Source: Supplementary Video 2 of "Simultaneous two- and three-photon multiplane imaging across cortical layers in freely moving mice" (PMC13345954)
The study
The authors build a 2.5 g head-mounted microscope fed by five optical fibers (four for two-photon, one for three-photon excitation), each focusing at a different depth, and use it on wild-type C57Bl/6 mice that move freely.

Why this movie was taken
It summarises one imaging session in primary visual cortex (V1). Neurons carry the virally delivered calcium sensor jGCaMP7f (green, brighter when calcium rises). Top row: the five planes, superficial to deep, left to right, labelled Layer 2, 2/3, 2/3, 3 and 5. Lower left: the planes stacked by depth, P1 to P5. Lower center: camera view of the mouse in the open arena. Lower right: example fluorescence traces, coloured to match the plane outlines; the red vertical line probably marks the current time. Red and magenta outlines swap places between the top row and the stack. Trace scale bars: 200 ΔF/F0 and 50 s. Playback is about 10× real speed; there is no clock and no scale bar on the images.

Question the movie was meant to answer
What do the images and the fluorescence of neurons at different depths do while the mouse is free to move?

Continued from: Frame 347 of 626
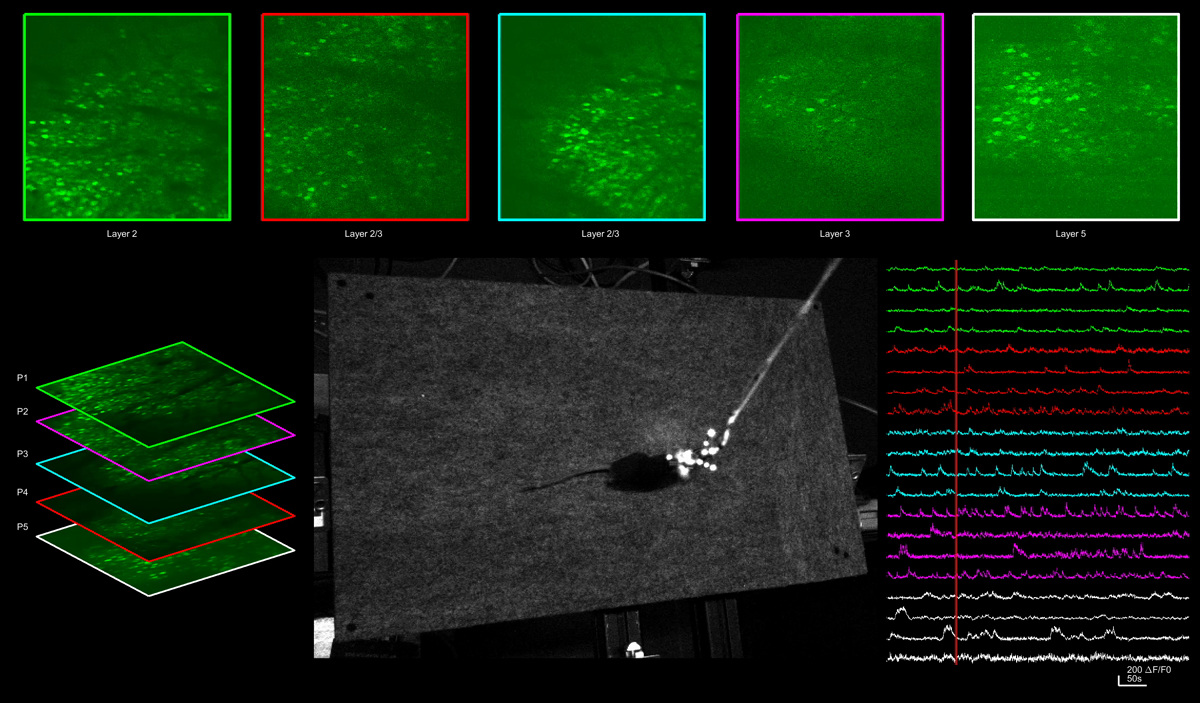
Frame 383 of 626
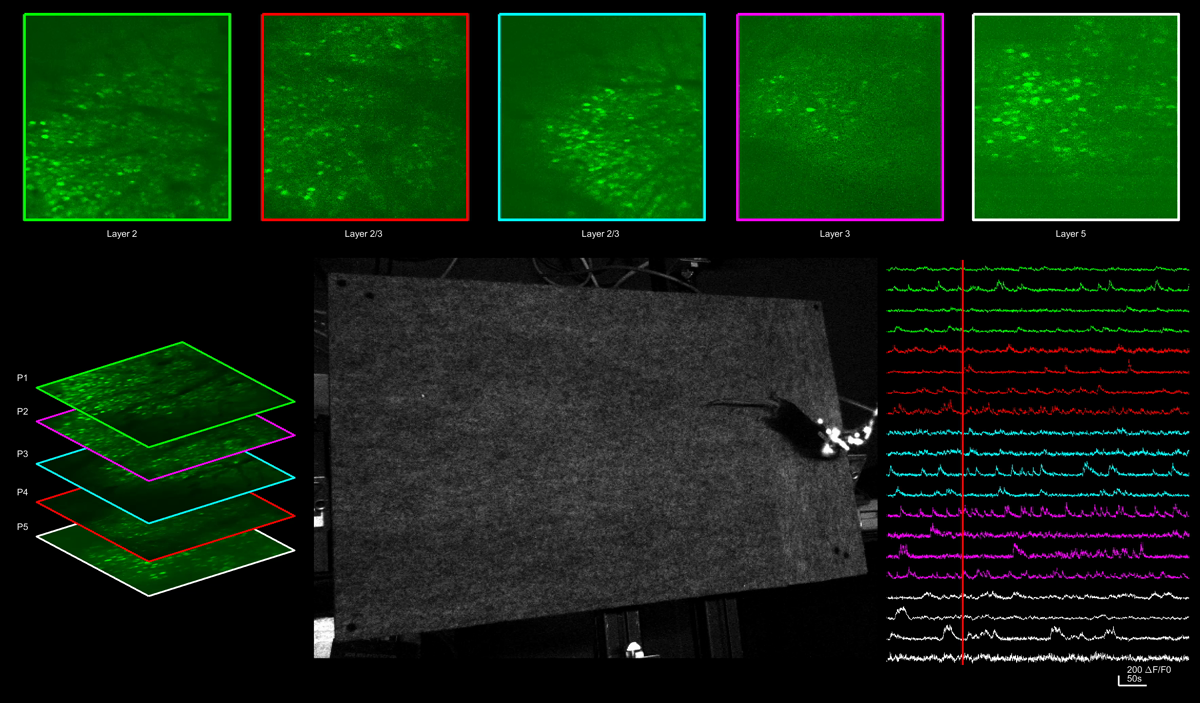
The broad rise in V1 subsides, most clearly in layer 2, as the mouse crosses the arena, pauses to reorient, then visits another edge. Over roughly 12 s the mouse walks toward the far side and bends toward the adjoining border. It holds that heading for about 4 s with little displacement, then swings sharply away and reaches the nearest edge with its head over it. Layer 2 somata lose about a fifth of their contrast over this stretch and the deeper layer 2/3 plane about a tenth, while layers 3 and 5 barely change on average, so the depths do not settle together.

The layer 5 cell that surged declines steadily to a low level by the end. It fell over many seconds while jGCaMP7f clears in about one, so its firing probably tapered rather than stopped. Layer 3 cells behave individually: one fires during the pause and is dark again by the end, while another roughly triples as the mouse reaches the edge.

Vessel-like gaps sharpen in layer 2, so a slight focus shift may add to its dimming. The same clusters remain recognisable after the fast swing.

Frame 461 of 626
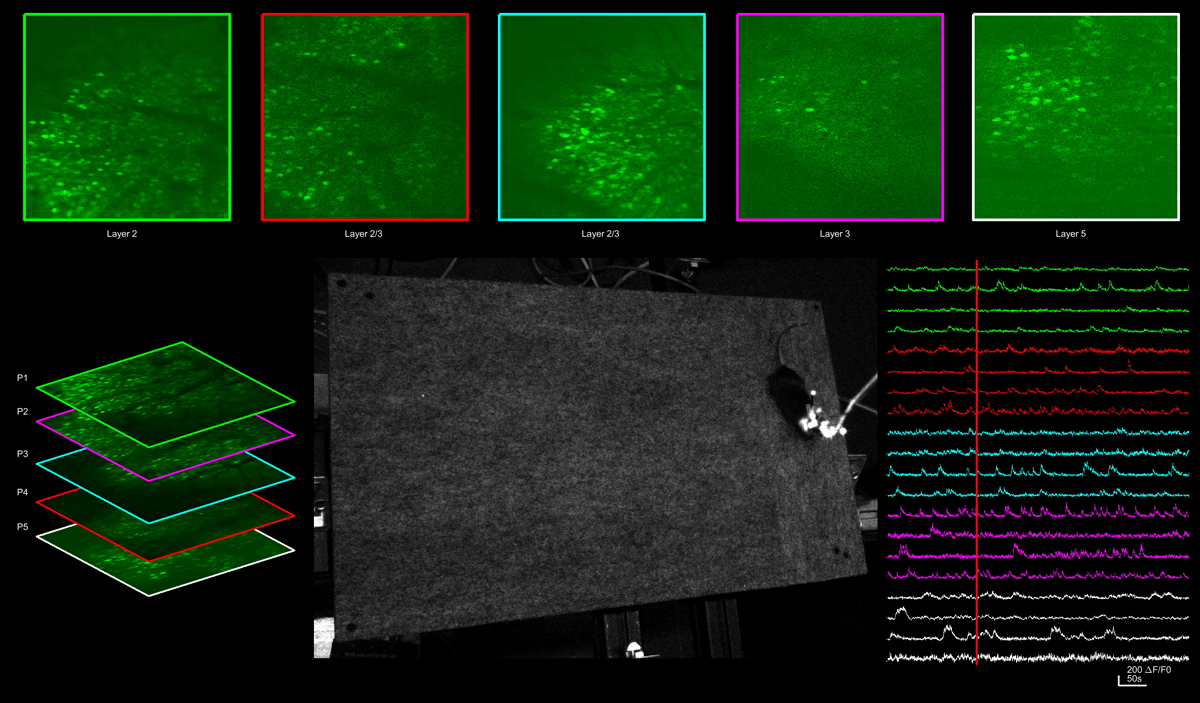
Cells at several depths fire in turn through a busy stretch of exploring, and one fast turn changes the whole layer 5 image. Over about 26 s the mouse follows the border to a corner, lingers, curls inward and crosses to the neighbouring edge. It puts its head over that edge, then doubles back to the border where it began. Two layer 3 somata and a cell in the shallower layer 2/3 plane brighten strongly while it lingers and curls inward. The latter fires in two large bursts, and the deeper layer 2/3 plane follows with several transients. The layer 5 cell that surged earlier rises again to much of its former brightness, so its activity recurs rather than being spent.

As the mouse doubles back, most layer 5 cells dim within about a second, together with tissue that holds no cells. That is too uniform to be firing that stopped cell by cell, so a shift in focus or light delivery is the likelier reason. Layer 3 dims somewhat too, while the deeper layer 2/3 plane stays brighter than when the mouse set out. Layer 3's largest soma remains bright. Soma clusters remain recognisable despite the repeated reversals.

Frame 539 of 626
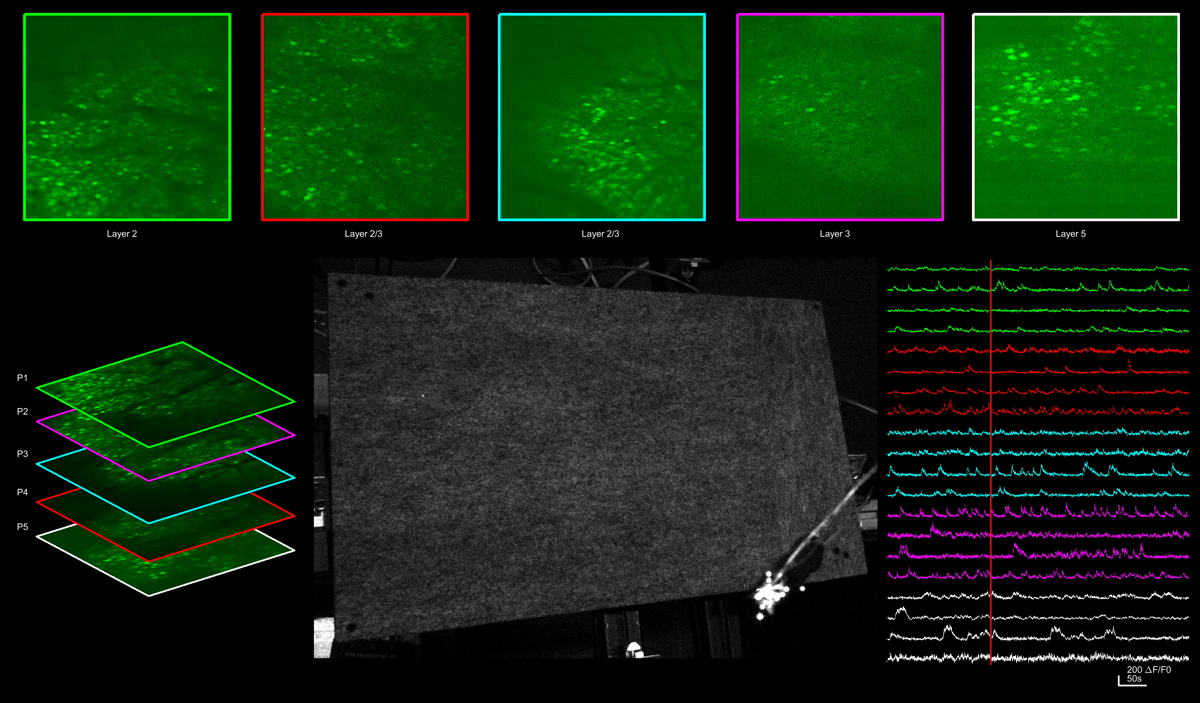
Layer 5 regains its brightness during a slow patrol of one border, and two of its cells probably fire as well. Over about 26 s the mouse puts its head over the edge, works its way along it to the corner, then rounds the corner in the last few seconds and leans over the adjoining side. The layer 5 plane begins to recover within the first few seconds, reversing the abrupt dimming that came with the previous turn, so much of its gain is restored imaging rather than new activity. Later in the patrol two layer 5 somata brighten well beyond this, in step with their example traces. Both are up before the corner is rounded, so that turn did not start them.

The deeper layer 2/3 plane loses about a quarter of its soma contrast, with most of its cells dimmer, probably because the activity of the previous stretch has ended. Layer 3 does not follow one course: two of its cells fire strongly in the middle of the patrol, then one is quiet and the other reduced, and the largest soma dips at the end. The same clusters remain identifiable around the corner.

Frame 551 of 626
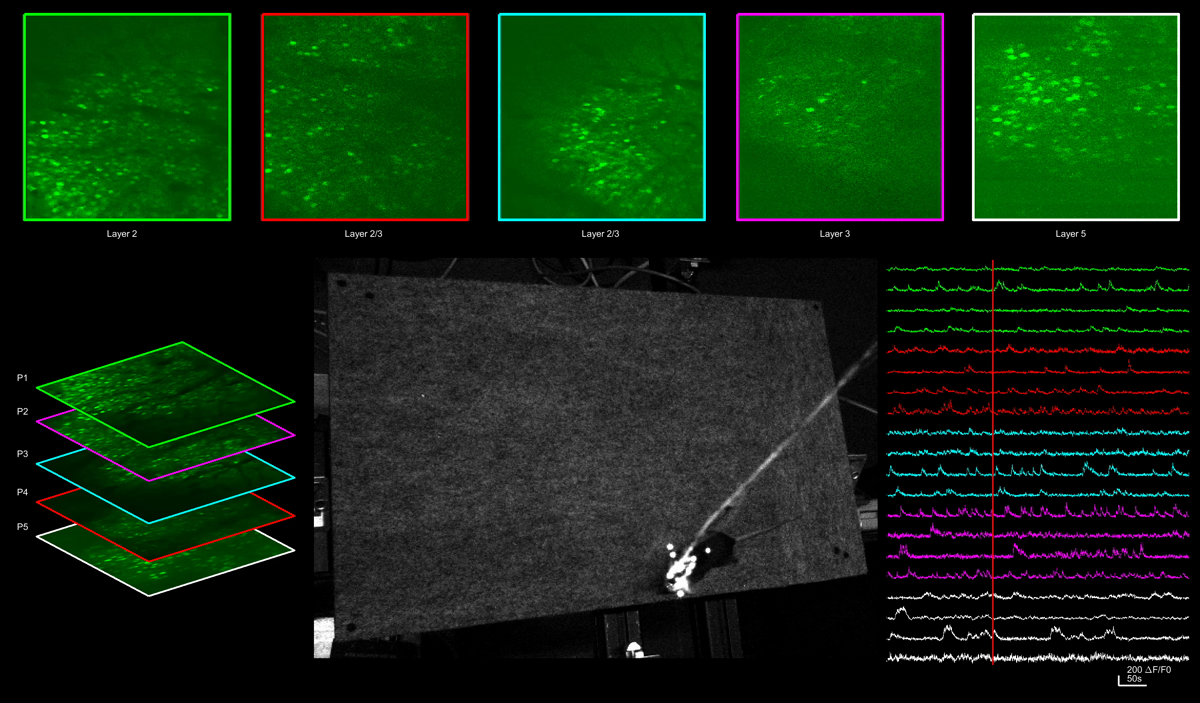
A few layer 3 neurons probably resume firing while layer 5 stays active. Over about 4 s the mouse pulls its head back from the edge, takes a few steps along the border, holds almost still for a moment, then swings its head toward the same border a little farther on. By the end layer 3's largest soma has recovered from its dip and mean soma contrast in that plane is up by about a fifth. The bright layer 5 cluster gains only slightly.

The rise in layer 3 is uneven: the typical cell gains little, and one soma that was bright is now fading. That favors cell-by-cell changes in firing over a shared shift in focus, although a small tilt as the head moved could still reveal some cells.

The two layer 5 cells that brightened during the patrol are still elevated, in line with their traces once the cursor's lead of roughly 10 s is allowed for. This withdrawal and return therefore brought no layer-wide response, and the same clusters remain identifiable.

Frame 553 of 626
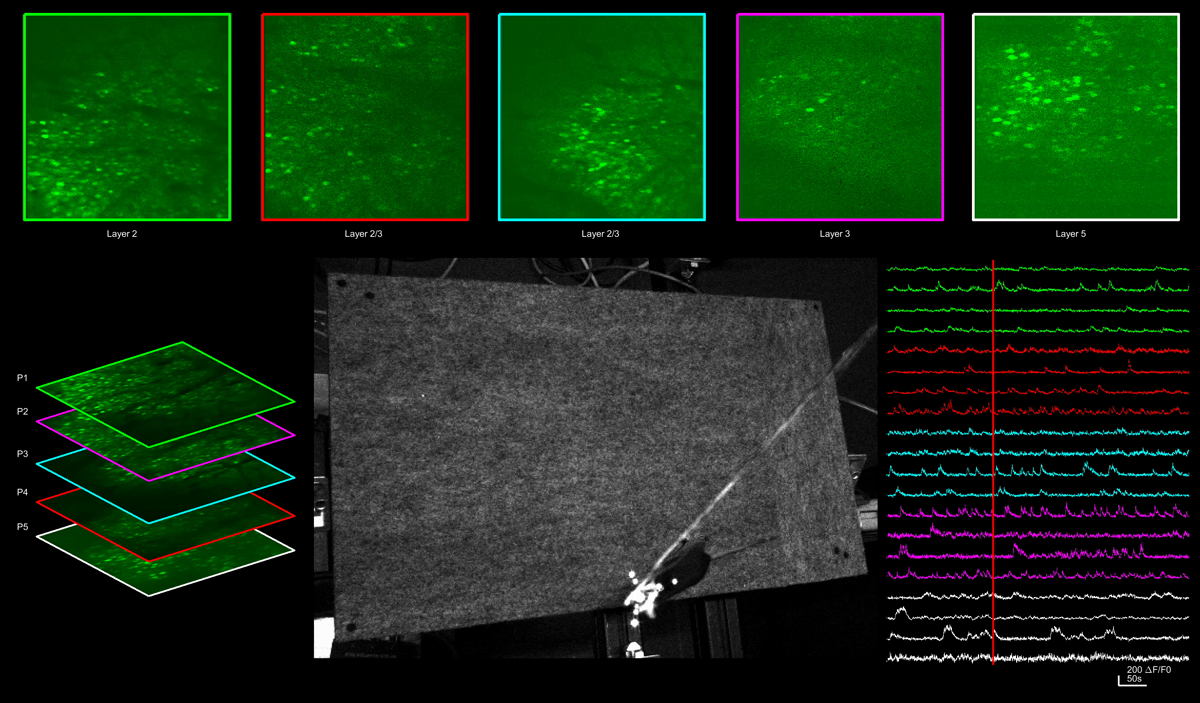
The V1 populations show no clear change as the mouse makes a quick step along the border, in roughly 0.7 s. The body stretches out and the head moves forward over the edge almost entirely in the first half of that time, then holds nearly still.

This step should briefly change optic flow and bring vestibular and motor signals to V1. jGCaMP7f rises quickly enough for a strong, shared burst of spiking to begin to show, yet no plane brightens as a whole. Weak or delayed responses could still be missed. Layer 3's standout soma is slightly less distinct, but that is within frame-to-frame noise, and the layer 5 cluster stays bright. The clusters keep their places through this sudden movement, so the tissue moved little within the imaging planes or was well corrected.

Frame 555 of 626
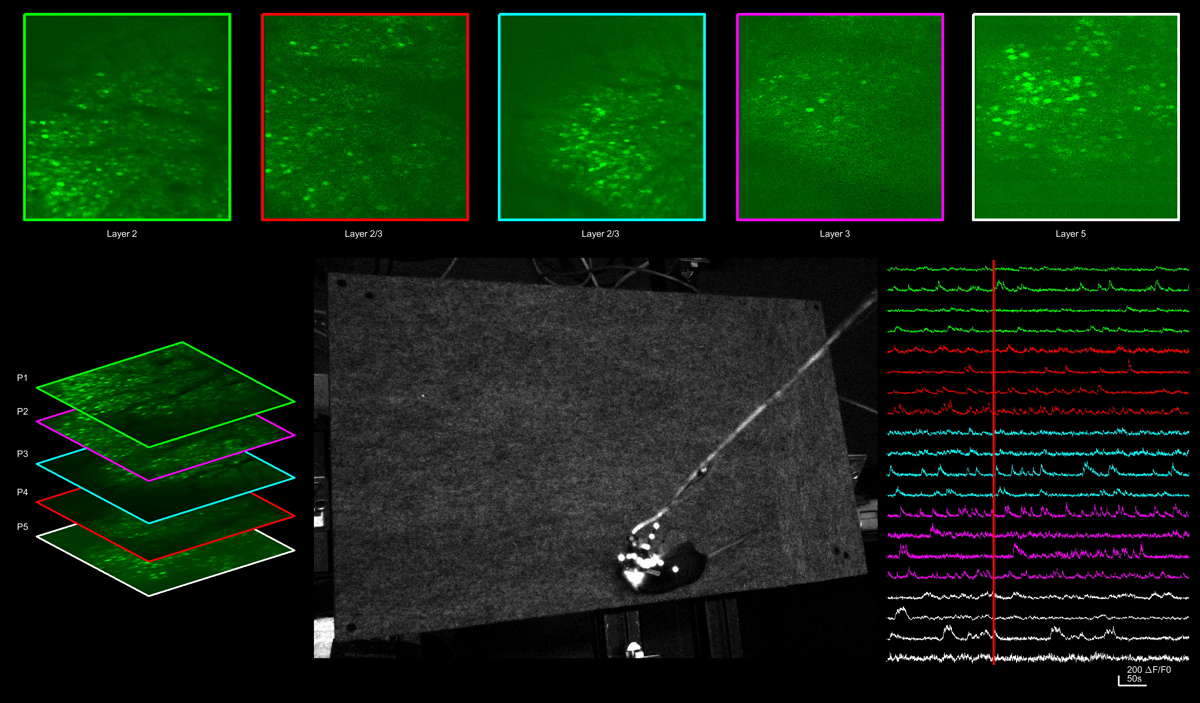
V1 again shows no shared surge of firing as the mouse abruptly breaks off its edge visit. Within about 0.7 s it draws its head back onto the board and folds its stretched body into a compact posture closer to the border, with its head turned more along the edge. The pull-back reverses the previous step, so visual motion and vestibular input should change direction almost at once.

Several layer 5 somata look slightly dimmer and softer, while faint cells in the shallower layer 2/3 plane separate a little better. jGCaMP7f can decay appreciably in this time after brief firing, but such small, opposite changes during a fast head movement are as likely to come from a slight focus shift or motion blur. The two layer 5 cells active since the patrol remain elevated through the withdrawal, so it did not switch them off. The same clusters hold their places, so cells remain trackable.

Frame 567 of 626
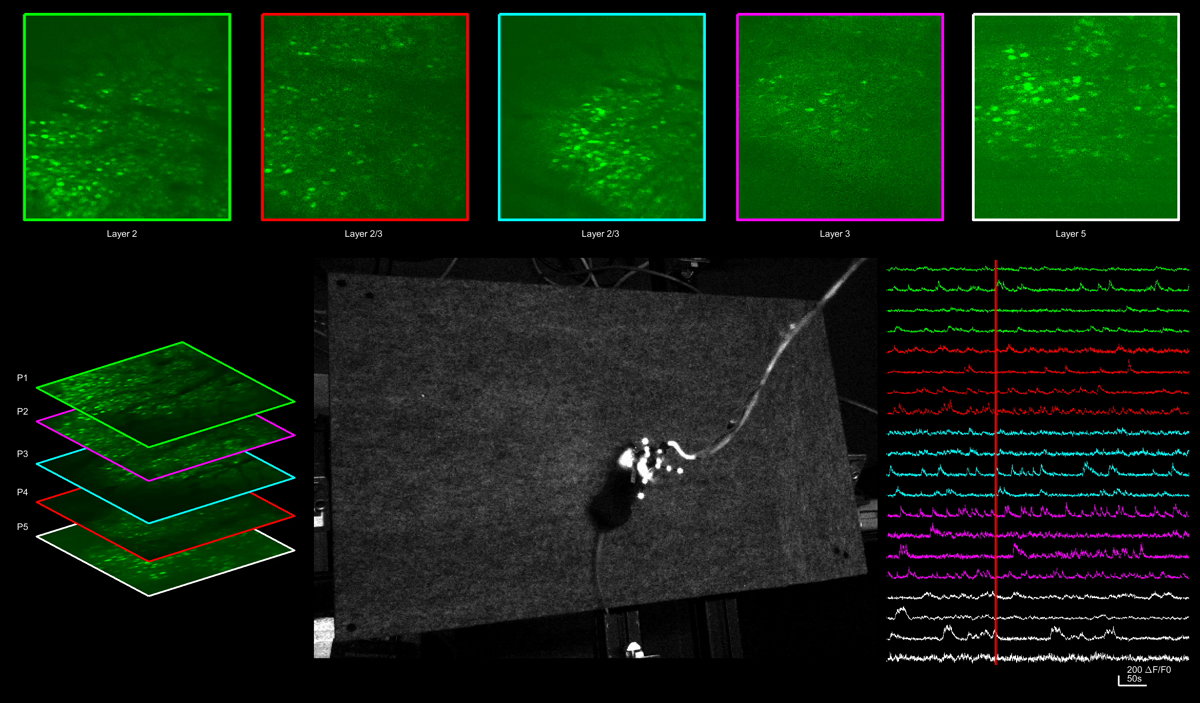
Two layer 5 cells wind down, and no layer surges together, as the mouse turns away from the border and heads into the arena. Over roughly 4 s it swings its head inward, its body follows within about the first 2 s, and it pauses briefly before taking another short step. It then turns its head while its body stays almost in place. Both layer 5 cells that were active along the border lose about half their brightness in this time, while the rest of the cluster stays bright. Leaving the edge and their decline coincide, but one departure cannot tie them together.

Several other layer 5 somata look crisp again, so the slight softening during the withdrawal was probably focus or motion rather than lost firing. Layer 3's largest soma is less distinct by the end, and cells in the shallower layer 2/3 plane are fainter. Reduced spiking or a small axial shift could explain either.

The cursor nears a layer 2 rise, but it leads the images by about 10 s and the layer 2 soma that follows this trace is still at rest, so that rise does not belong to this turn.

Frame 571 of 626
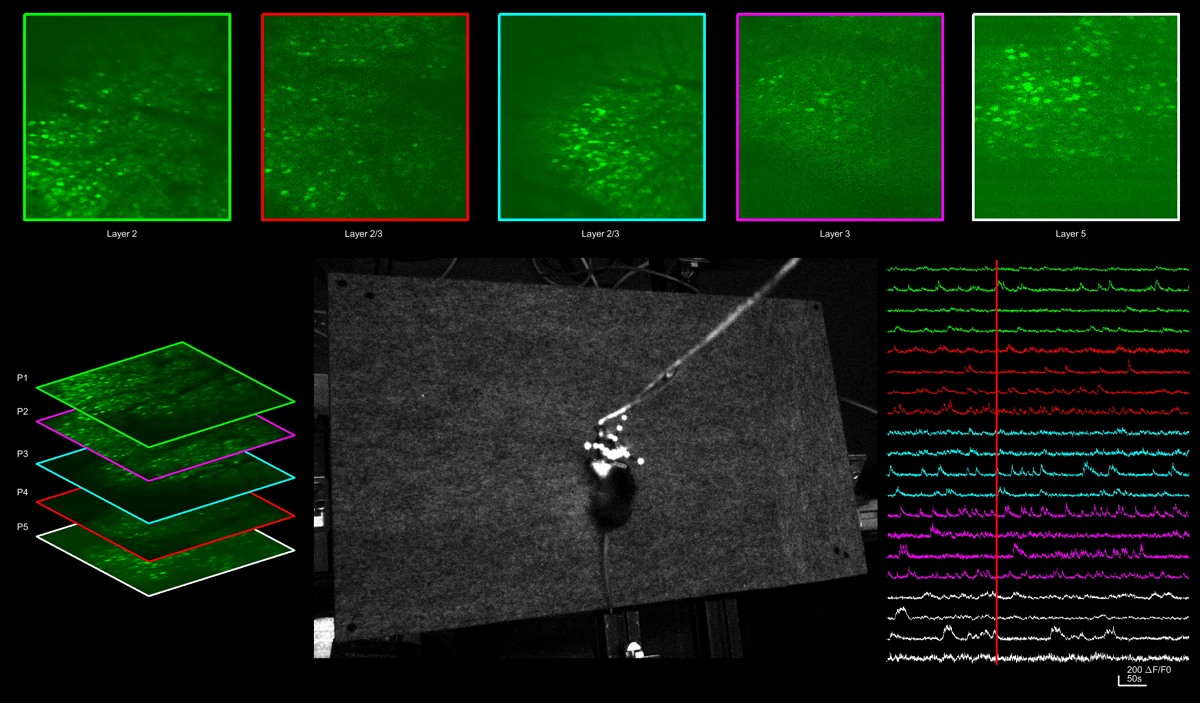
V1 again shows no shared surge of firing as the mouse makes a quick turn almost on the spot, in a little over a second. The head swings well round: much of the rotation falls in the first third of a second, and the rest is done by the end, with the body pivoting into line behind it. With so little forward movement, the inputs should be mainly rotational: the scene sweeping across the retina plus vestibular head-movement signals, which reach mouse V1 in other work [PMC12541342].

The layer 5 cluster stays bright through the turn, so its activity is not visibly tied to this rotation. Somata in layer 2 and the shallower layer 2/3 plane look slightly fainter, but this is close to frame-to-frame variation. The layer 2 cell whose trace is rising at the cursor is still dark, because the cursor leads the images. The same clusters stay in place despite the fast head rotation.

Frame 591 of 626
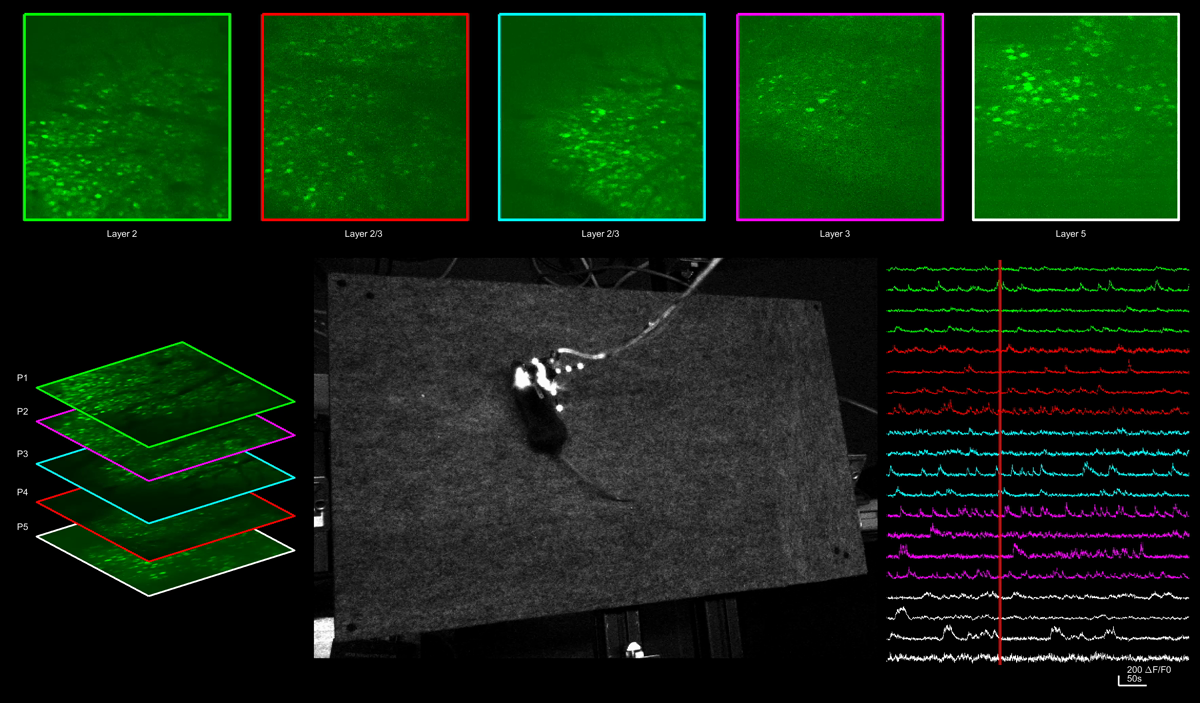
A layer 3 cell and then a layer 5 cell gain activity as the mouse leaves its turn and walks farther inward, while the layers as a whole stay level. Over roughly 7 s it steps off along a curve, swinging its head and body to one side, then bends back toward the far border and straightens, slowing at the end. This combines forward optic flow with two opposing rotations, yet no plane brightens as a whole.

The layer 3 soma roughly doubles during the first curve and is fading by the end. The layer 5 cell that had wound down after the edge visit more than doubles as the path bends back, so it can fire away from a border too. Their different timing suggests separate drives, or chance, rather than one response to self-motion. Layer 3's largest soma recovers some brightness as well.

The cursor already meets a layer 2 rise and one in the deeper layer 2/3 plane, but it runs about 10 s ahead, and neither matching soma has brightened yet. The layer 5 cluster stays bright, and the same clusters remain trackable.

